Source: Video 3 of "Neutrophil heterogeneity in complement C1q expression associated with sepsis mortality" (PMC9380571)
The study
The authors study neutrophils and the complement protein C1q in sepsis, using patient blood and mouse models. One model is acute lung injury in mice given bacterial lipopolysaccharide (LPS).

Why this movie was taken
It is one of a set of intravital movies of the lung in living mice (PBS, LPS, and LPS plus C1q); this one is an LPS mouse without added C1q, imaged 18 h after LPS through a pulmonary imaging window with a video-rate laser scanning microscope. Red: neutrophils (anti-Ly6G antibody). Green: blood vessel endothelium (anti-CD31 antibody). Blue: dextran injected into the tail vein, marking blood flow. Single merged panel, after an opening title card. Scale bar 50 µm. A clock is printed at top left; the legend says time is marked as minutes, but it is unclear whether the format is min:s or h:min.

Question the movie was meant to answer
Where are neutrophils in the lung microcirculation of an LPS-treated mouse, how do they behave over time, and what does the dextran signal look like around them?

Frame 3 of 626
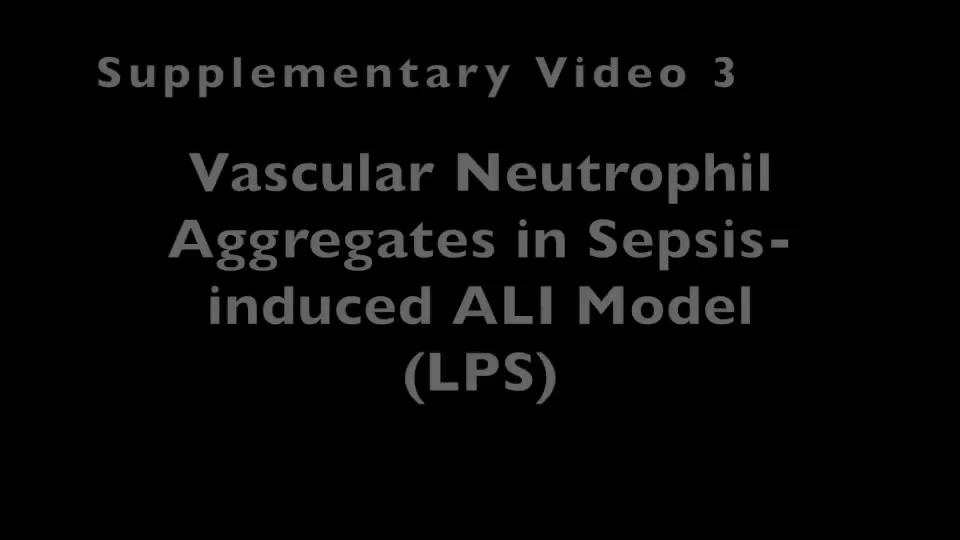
The lung's gas-exchange surface is a dense mesh of capillaries wrapped around air-filled alveoli, lined by CD31-positive endothelium and perfused by plasma that the injected dextran will trace. Many of these capillary segments are narrower than a neutrophil, so even in healthy lungs neutrophils must deform to squeeze through, and they pause often, forming a marginated pool. In other work, LPS makes neutrophils stiffer through actin assembly and stickier through integrins, while the activated endothelium displays more adhesion molecules; cells then stall for longer, gather into clusters and can plug capillaries, and the barrier may leak. By 18 h after LPS this response should be well established.

The movie can test this by following Ly6G-labelled neutrophils against vessel wall and plasma: whether they pass, crawl, stay arrested or cluster, and whether dextran reaches the segments around them. Missing dextran near a cluster would suggest blocked flow, though a packed cell also simply displaces plasma; dextran in the airspaces would suggest leak.

No tissue is visible yet, only a title card naming vascular neutrophil aggregates in the LPS model. That is the authors' interpretation, so the state of these vessels and neutrophils remains to be seen.

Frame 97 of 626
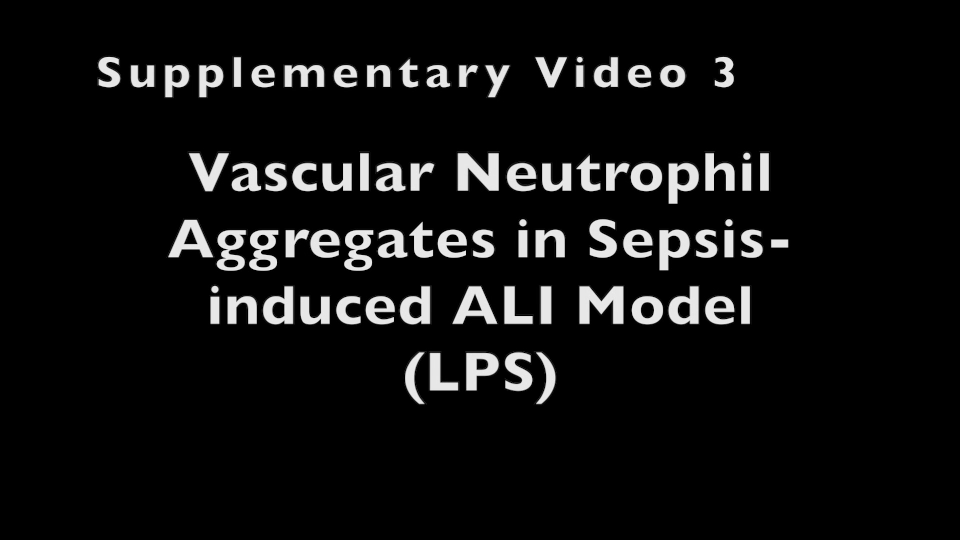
The lung has not come into view yet: the movie is still on its title card, so no neutrophil, endothelium or dextran signal can be read, and this interval says nothing about how the microcirculation behaves.

One point matters for reading what follows. The title's word "aggregates" could cover two different states: neutrophils bound to one another, or neutrophils held separately in neighbouring capillary segments because each is too stiff or too sticky to pass. Ly6G labelling alone would make both look like a cluster. Cells that move or break away as a unit would favour true adhesion between neutrophils, whereas cells that stall and leave independently would favour individual trapping. The movie begins 18 h after LPS, so it can show whether clusters persist, grow or disperse, but probably not how the first ones formed.

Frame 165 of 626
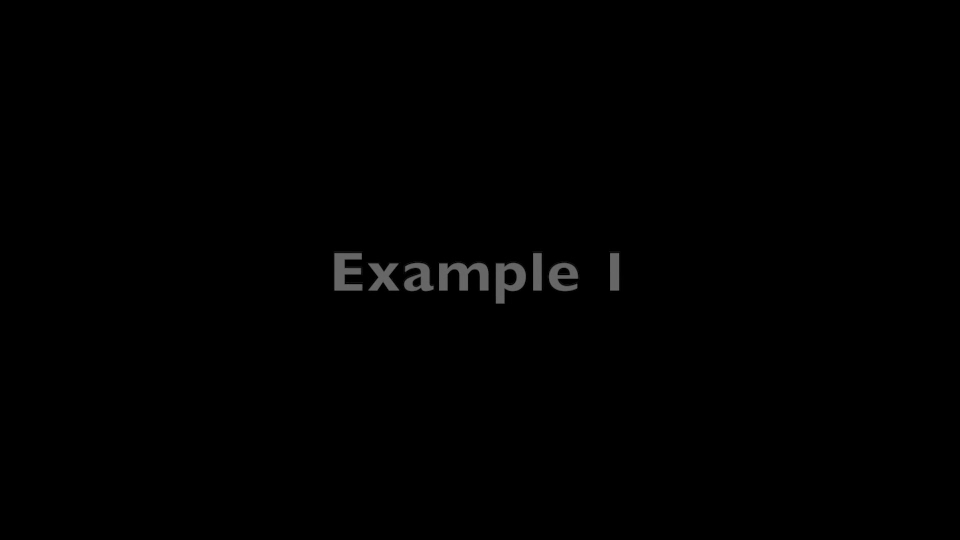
The lung is still out of view: the title has given way to a card reading "Example 1", now fading, so neutrophils, endothelium and dextran remain unseen and nothing about the microcirculation can be concluded from this interval.

The label does suggest that more than one example will follow, probably separate fields or separate mice. That matters because neutrophil retention in the lung is patchy: in other work, neighbouring capillary segments can differ greatly in how many cells they hold, since local diameter, pressure and endothelial activation vary. Examples chosen to show aggregates can reveal how neutrophils behave within them, but not how common they are across the lung. If a second field appears, its cells should be treated as a new population rather than as a later state of the first.

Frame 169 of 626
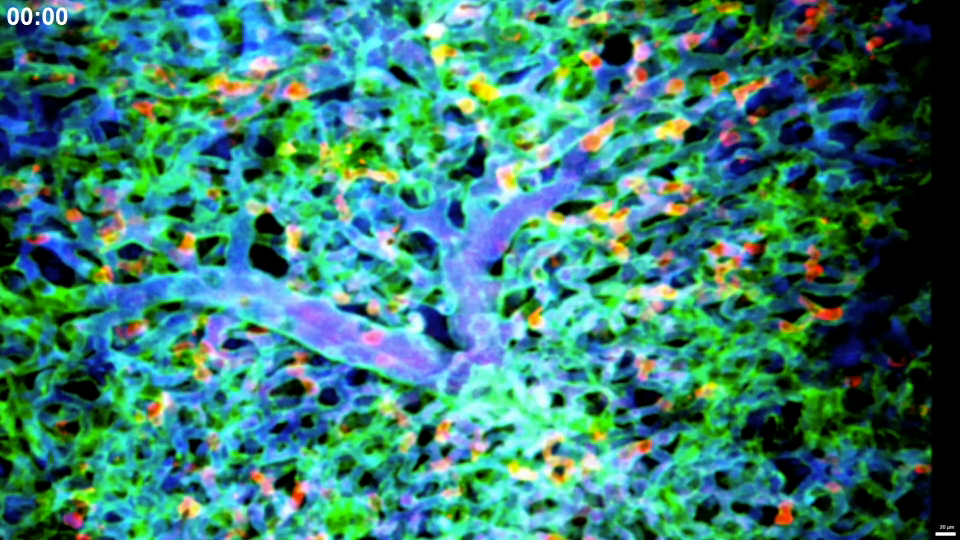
The lung's capillary bed is holding many neutrophils at 18 h after LPS. Ly6G-positive cells lie throughout the CD31-lined mesh, some alone and others in groups of a few touching or neighbouring cells. Several are drawn out along their capillary, as expected of cells squeezed into narrow tubes. The wide branching vessel contains only a few distinct cells, which points to retention mainly in the capillaries, probably because stiffened, sticky neutrophils lodge there. With the clock at 00:00, a single view cannot separate arrested cells from slow-moving ones, nor bound aggregates from individual trapping.

Dextran fills the wide vessel and many capillaries, so plasma has reached much of this bed. Other segments show CD31 with little dextran, some beside neutrophils and some not; poor perfusion is possible, but so are collapsed or out-of-focus segments. Hazy dextran near the tissue edge could be leak or deeper vessels. Most airspace gaps stay dark, giving no sign of widespread flooding.

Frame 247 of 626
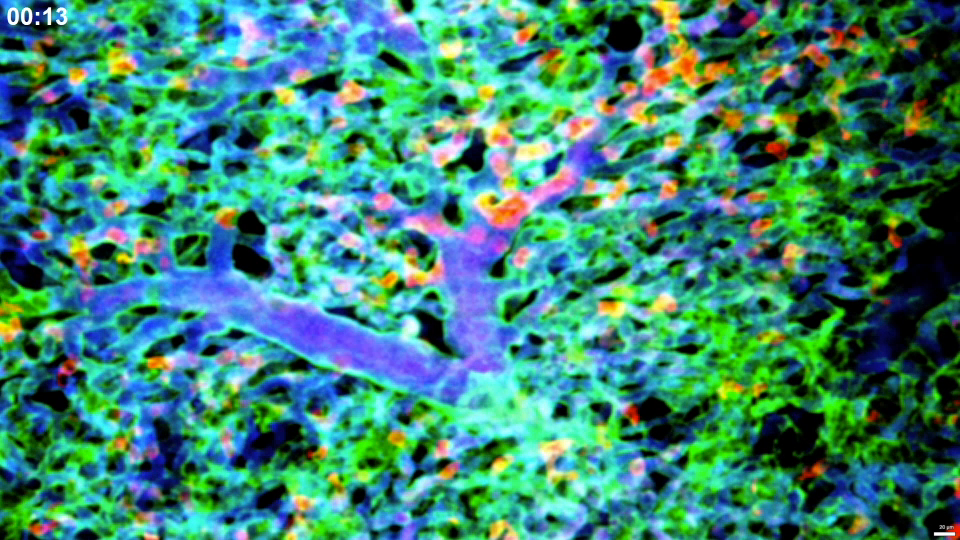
Neutrophils are now travelling through the wide vessel as a packed mass as well as lodging in the capillaries. Its curved branch holds few distinct cells until 00:07; at 00:08 a Ly6G-positive mass about 75 µm long lies along one wall, with dextran beside it, so blood could still pass. By 00:12 it has slid along the branch toward the narrower end, largely intact, and at 00:13 it breaks over the fork there, having moved roughly 85 µm in five clock units. Moving as a unit through a lumen far wider than one cell favours neutrophils bound to one another, perhaps through platelets, over separate trapping. Its outward path suits an arteriole. Its arrival fell between time points, and 00:09 is blank.

In the straight branch, what is probably one rounded neutrophil shifts outward from 00:00 to 00:11, about 13 µm per clock unit, before leaving view. If the units are minutes, that is wall crawling or slow rolling rather than free flow.

A second dense group appears at the curved branch's tip by 00:08 and then lies in the vessels beyond. Many capillary cells also change position. Reduced dextran within the mass may simply be displacement by cells.

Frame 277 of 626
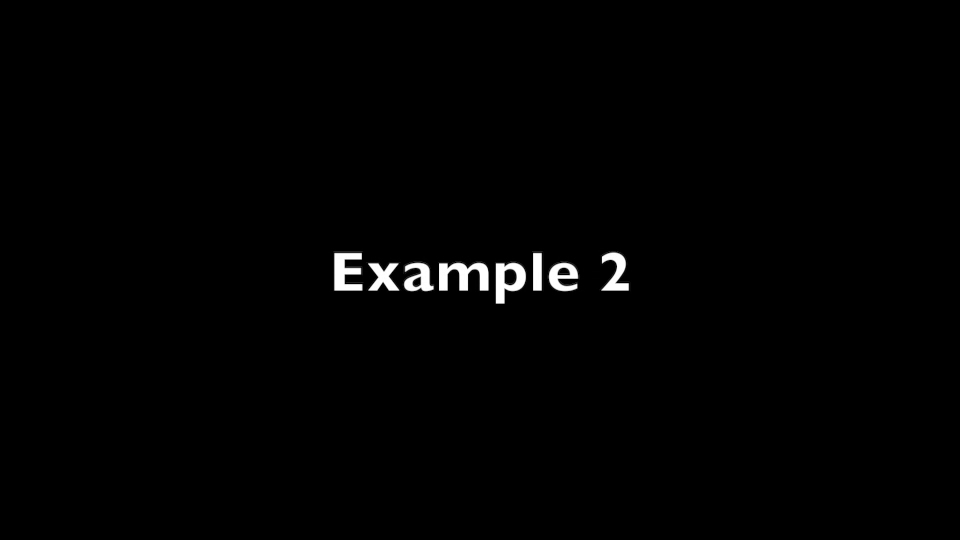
The travelling neutrophil mass comes apart at the fork, so it was a passing clump rather than a lasting plug. Ly6G-positive cells leave one arm by about 00:15 while others still line the other arm; between 00:15 and 00:16 the Ly6G-positive area in the branch falls by more than half, and dextran fills most of both arms, with some neutrophils remaining beside the fork and a dense group farther out. Cells probably continued outward into narrower vessels, although they cannot be followed individually. A clump that crossed a wide lumen together yet divides at a fork has contacts strong enough to travel with but weak enough to break. Dextran probably refills space the cells had displaced.

Single rounded neutrophils reappear in the straight branch by 00:15. Capillary neutrophils behave unevenly: near the tissue edge several hold their place while changing shape, and others appear or vanish between time points. Arrest and transit therefore coexist.

The first example then ends, and the "Example 2" card shows no tissue. The next field should be read as a separate population.

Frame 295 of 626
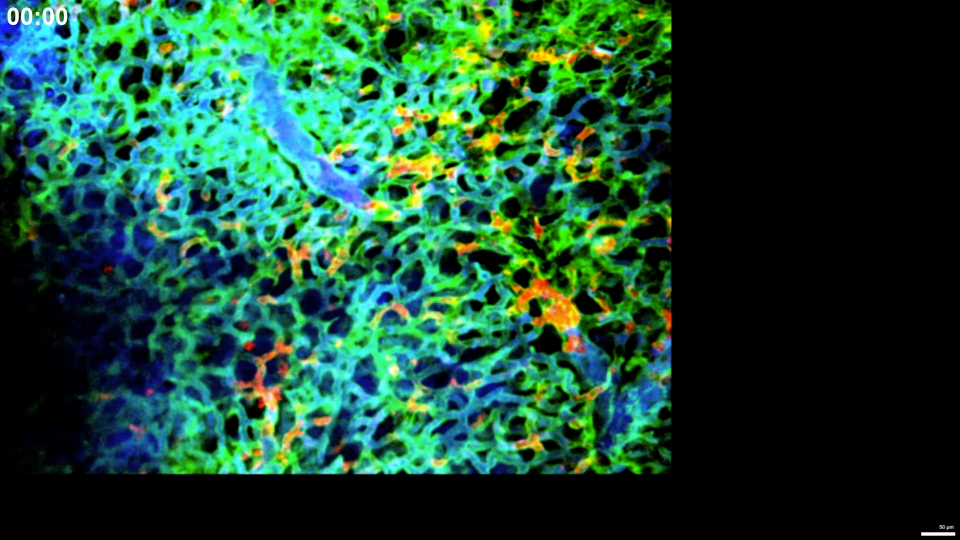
In this second field, a separate population, neutrophils are again retained in capillaries, and one large group occupies the end of a wider vessel. Its Ly6G signal nearly fills the lumen where the vessel meets the capillary mesh. Dextran fills the vessel on one side of the group, while several capillaries on the other side show CD31 with little dextran. If this is a feeding arteriole, the cells could be obstructing its outflow, but flow direction is unknown, and a single time point cannot show a plug.

Perfusion looks patchy. Capillaries around the other wide vessel carry abundant dextran and few neutrophils, whereas the dextran-poor side of the field holds more cells, some elongated along their segments. Trapped cells may impede plasma, or slow flow may favour their retention; uneven focus could contribute. That other vessel is largely open, with neutrophils near its tapered end.

Faint dextran haze in some airspaces could be leak or deeper vessels. Persistence of the large group will be the useful test.

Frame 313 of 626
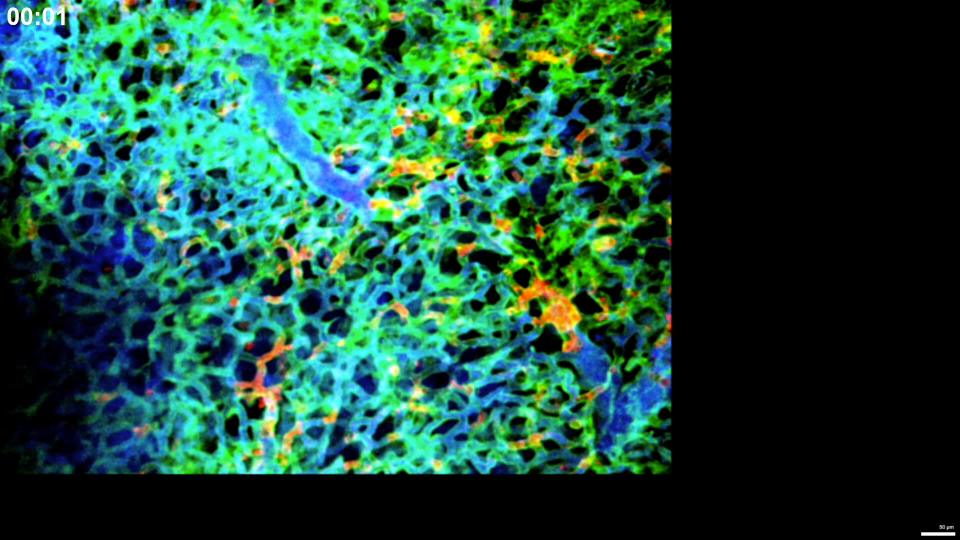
The neutrophil group at the end of the wider vessel holds its place from 00:00 to 00:01, so these cells are retained rather than simply passing through at that moment. Its Ly6G-positive outline shifts slightly at the edge facing the open lumen, and dextran still reaches that edge, as would be expected if cells settle or deform against a narrowing. A single step cannot tell a durable plug from a clump that will move on, as the first example's did.

In the capillaries, the branched chain of neutrophils also stays put, its cells still moulded to their segments, while a curved cell elsewhere shortens or moves on and a few others fade. Arrest and movement again coexist.

Capillaries toward the dim edge gain both CD31 and dextran signal, which suggests a change in focal depth rather than restored perfusion. The dextran-poor side beyond the large group stays much the same, so impaired flow there remains possible but unproven.

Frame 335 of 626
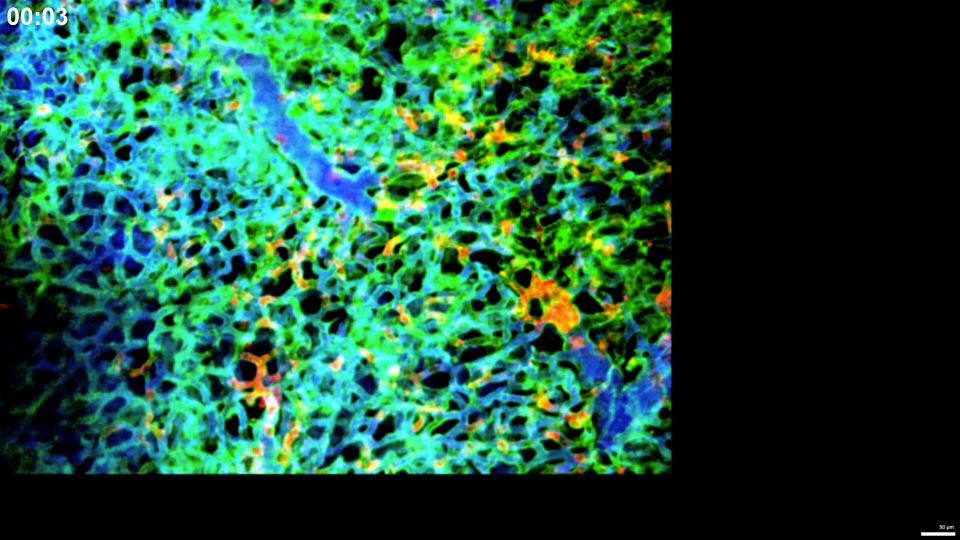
The large neutrophil group is still lodged at the vessel-to-capillary junction, but it is being remodelled. At 00:02 its Ly6G signal extends as a tapered end into the wider lumen; by 00:03 that end has thinned and overlaps dextran, while the rest stays packed around the first capillary loop. Cells were probably pressed further into the mesh or shed, which would suit an arteriole, though flow direction is still not shown. The mesh beyond remains dextran-poor, so partial obstruction is possible.

Neutrophils also collect at the near field border, where a dense patch appears by 00:02 and is still there at 00:03. At the other wide vessel's tapered end, neutrophil signal falls and dextran marks a short side branch by 00:03, probably because cells left or the focus shifted.

In the capillaries, the branched chain keeps its core around one airspace while its upper arm breaks up, and new cells appear in nearby segments. Retained groups therefore exchange cells at their edges, favouring individual trapping or loose contacts over a rigid aggregate.

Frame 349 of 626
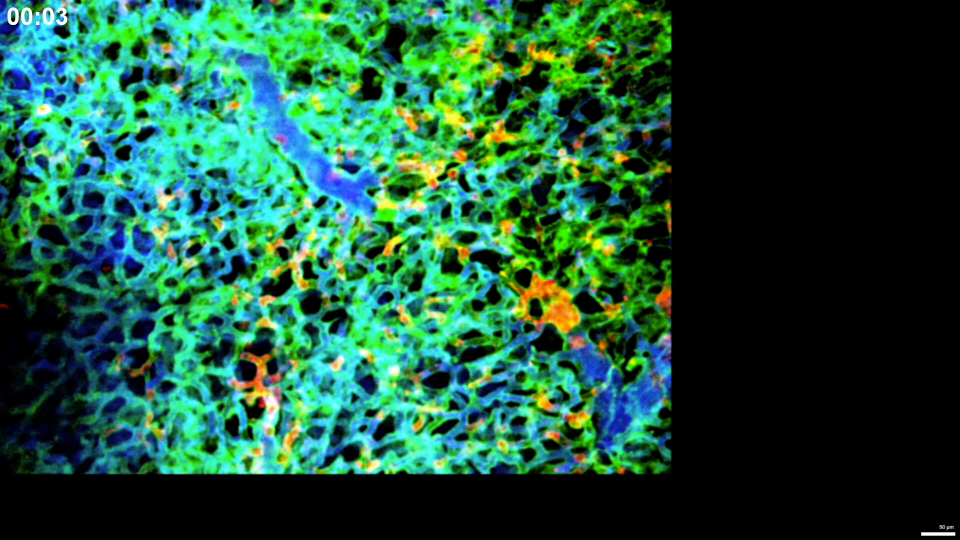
The neutrophils and vessels show no change here because the movie is holding a single recorded time point, with the clock at 00:03 throughout. The stillness of the large group at the vessel-to-capillary junction is therefore not further evidence of arrest, and nothing new is learned about flow.

The held view does show that neutrophil retention and plasma exclusion do not always go together. Ly6G dominates in the large group and in the core of the branched capillary chain, where packed cells probably displace most of the plasma. Just beyond that core, one segment carries strong Ly6G, CD31 and dextran signals together, so plasma probably lies beside or between the cells there, although vessels overlapping in depth could look the same. Dextran in such a segment would mean plasma has reached it, not that it is still flowing.

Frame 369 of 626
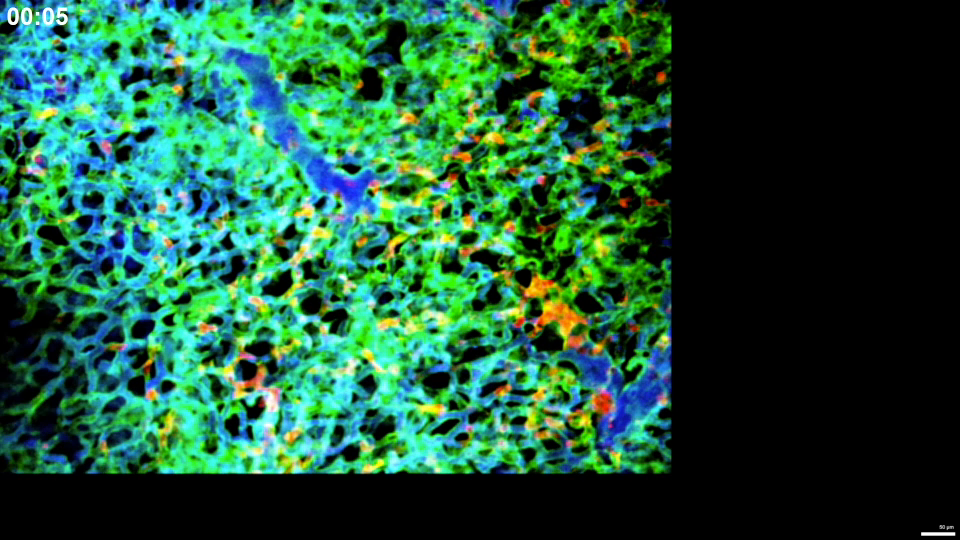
The large neutrophil group at the vessel-to-capillary junction is rearranging its cells while staying lodged, without clear net loss. Its Ly6G signal changes little at 00:04; by 00:05 it forms two lobes, one by the first capillary loop and one nearer the wide lumen, but the total area it covers is not reduced. Cells are therefore probably shifting within the group rather than leaving it. The mesh beyond stays dextran-poor.

A rounded Ly6G-positive body appears within the same wide vessel at 00:05, bordered by dextran. At roughly 30 µm across it is too big for one neutrophil, so several cells are probably clumped together in a lumen wide enough to let single cells pass. That favours adhesion between neutrophils, or to the wall, over narrow-vessel trapping. It probably arrived with flow, because the lodged group lost no matching area; its entry was not caught.

The dense patch at the near field border has largely gone by 00:04. The branched capillary chain also thins around its airspace by 00:05, so retention here remains partly reversible.

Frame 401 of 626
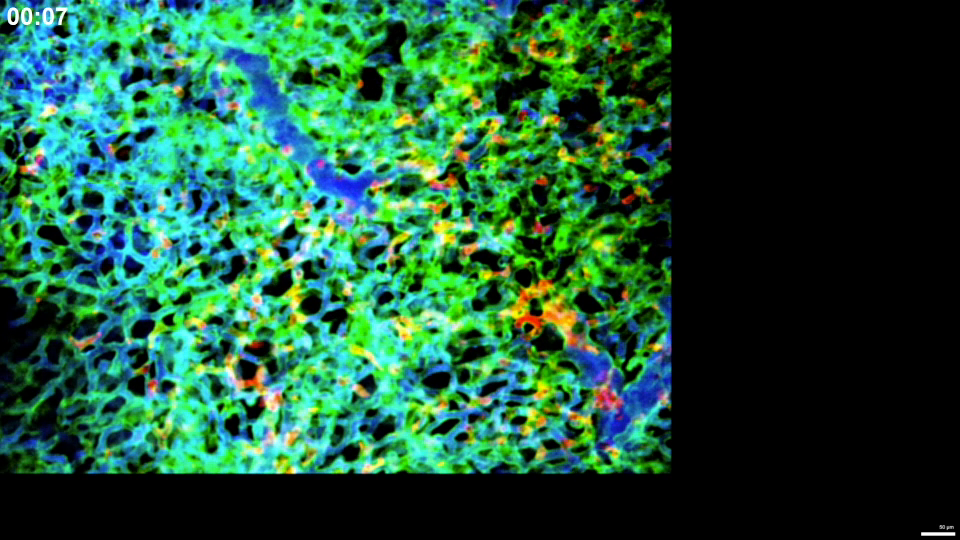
The large neutrophil group is spreading into the capillary mesh while staying lodged at its junction with the wide vessel. Its two lobes at 00:05 become a branched Ly6G-positive network by 00:06, and by 00:07 cells encircle a small airspace, moulded to the capillaries around it, while a thinner tail trails toward the lumen. Pressure from the wide vessel probably drives the cells inward, which would again suit an arteriole, though crawling could do the same. The mesh beyond stays dextran-poor, so redistribution has not visibly restored plasma there.

The clump inside that vessel remains near the same place but loosens: compact at 00:05, it is smaller at 00:06 and patchy, mixed with dextran, by 00:07. Its cells are probably held by the wall or each other, with contacts weak enough to rearrange, although replacement by new cells is possible.

In the other wide vessel, small rounded neutrophils appear along the lumen by 00:07 amid abundant dextran, so single cells there leave it largely open. The branched capillary chain keeps its core around the airspace.

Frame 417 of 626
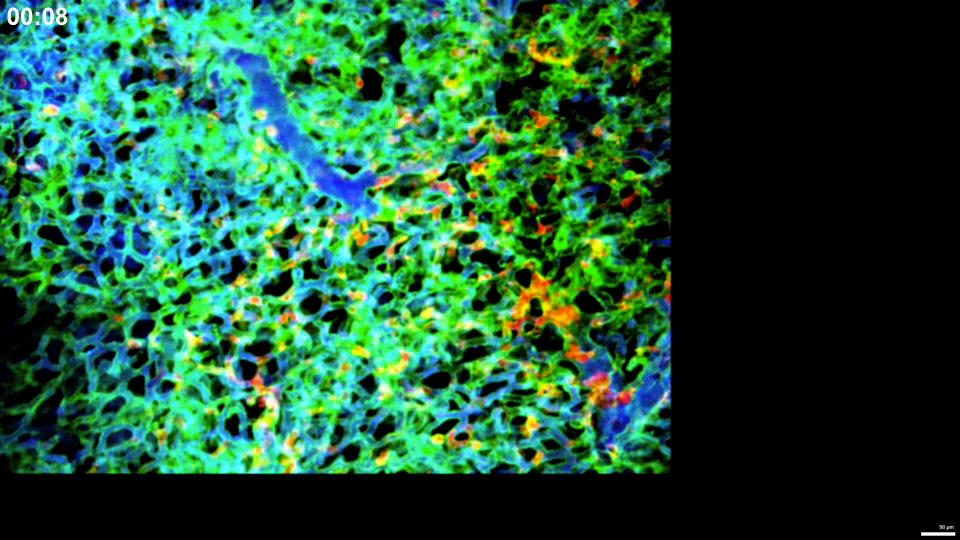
The large neutrophil group keeps working its way from the vessel-to-capillary junction into the mesh in one recorded step, from 00:07 to 00:08. Its Ly6G area at the vessel end drops by about a fifth, signal fades from the capillary ring around one small airspace but strengthens along segments deeper in the mesh, and the tail toward the lumen breaks into separate pieces. Cells were probably pushed or crawled between neighbouring segments, which favours individual trapping or loose contacts over a rigid aggregate.

In the same wide vessel, the clump that had loosened is denser again and reaches toward the junction, shortening the dextran-filled gap between them. Ly6G-positive area in this lumen more than doubles, which regrouping or tail fragments alone would not explain, so new neutrophils probably arrived. Its loosening was not steady dispersal. The mesh beyond remains largely dextran-poor.

In the other wide vessel, rounded neutrophils now occupy different positions, consistent with transit or brief wall contact, and abundant dextran still surrounds them. The branched capillary chain loses signal around its airspace but persists along an adjoining segment.

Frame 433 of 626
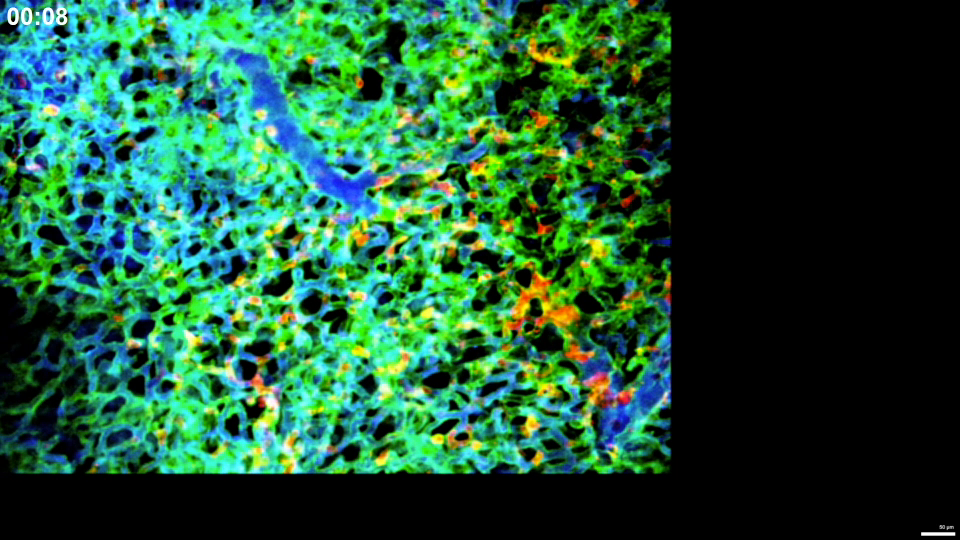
The neutrophils and vessels show no change here because the movie holds one recorded time point, with the clock at 00:08 throughout. The lodged group's stillness is therefore not added evidence of arrest, and nothing new is learned about flow.

The held view does show how unevenly this capillary bed retains cells. On the side away from the large group, CD31-lined segments carry dextran in most places and hold only scattered single neutrophils, so isolated cells there have not kept plasma out of the surrounding mesh, probably because many interconnected segments offer ways around each one. Around the large group, cells occupy several adjoining segments and those detours may be blocked too, although low local flow could equally have favoured their retention.

Some gaps in the well-filled region contain dim dextran haze while neighbouring gaps stay dark. Deeper capillaries or patchy leak could explain this, and a single held view cannot separate them.

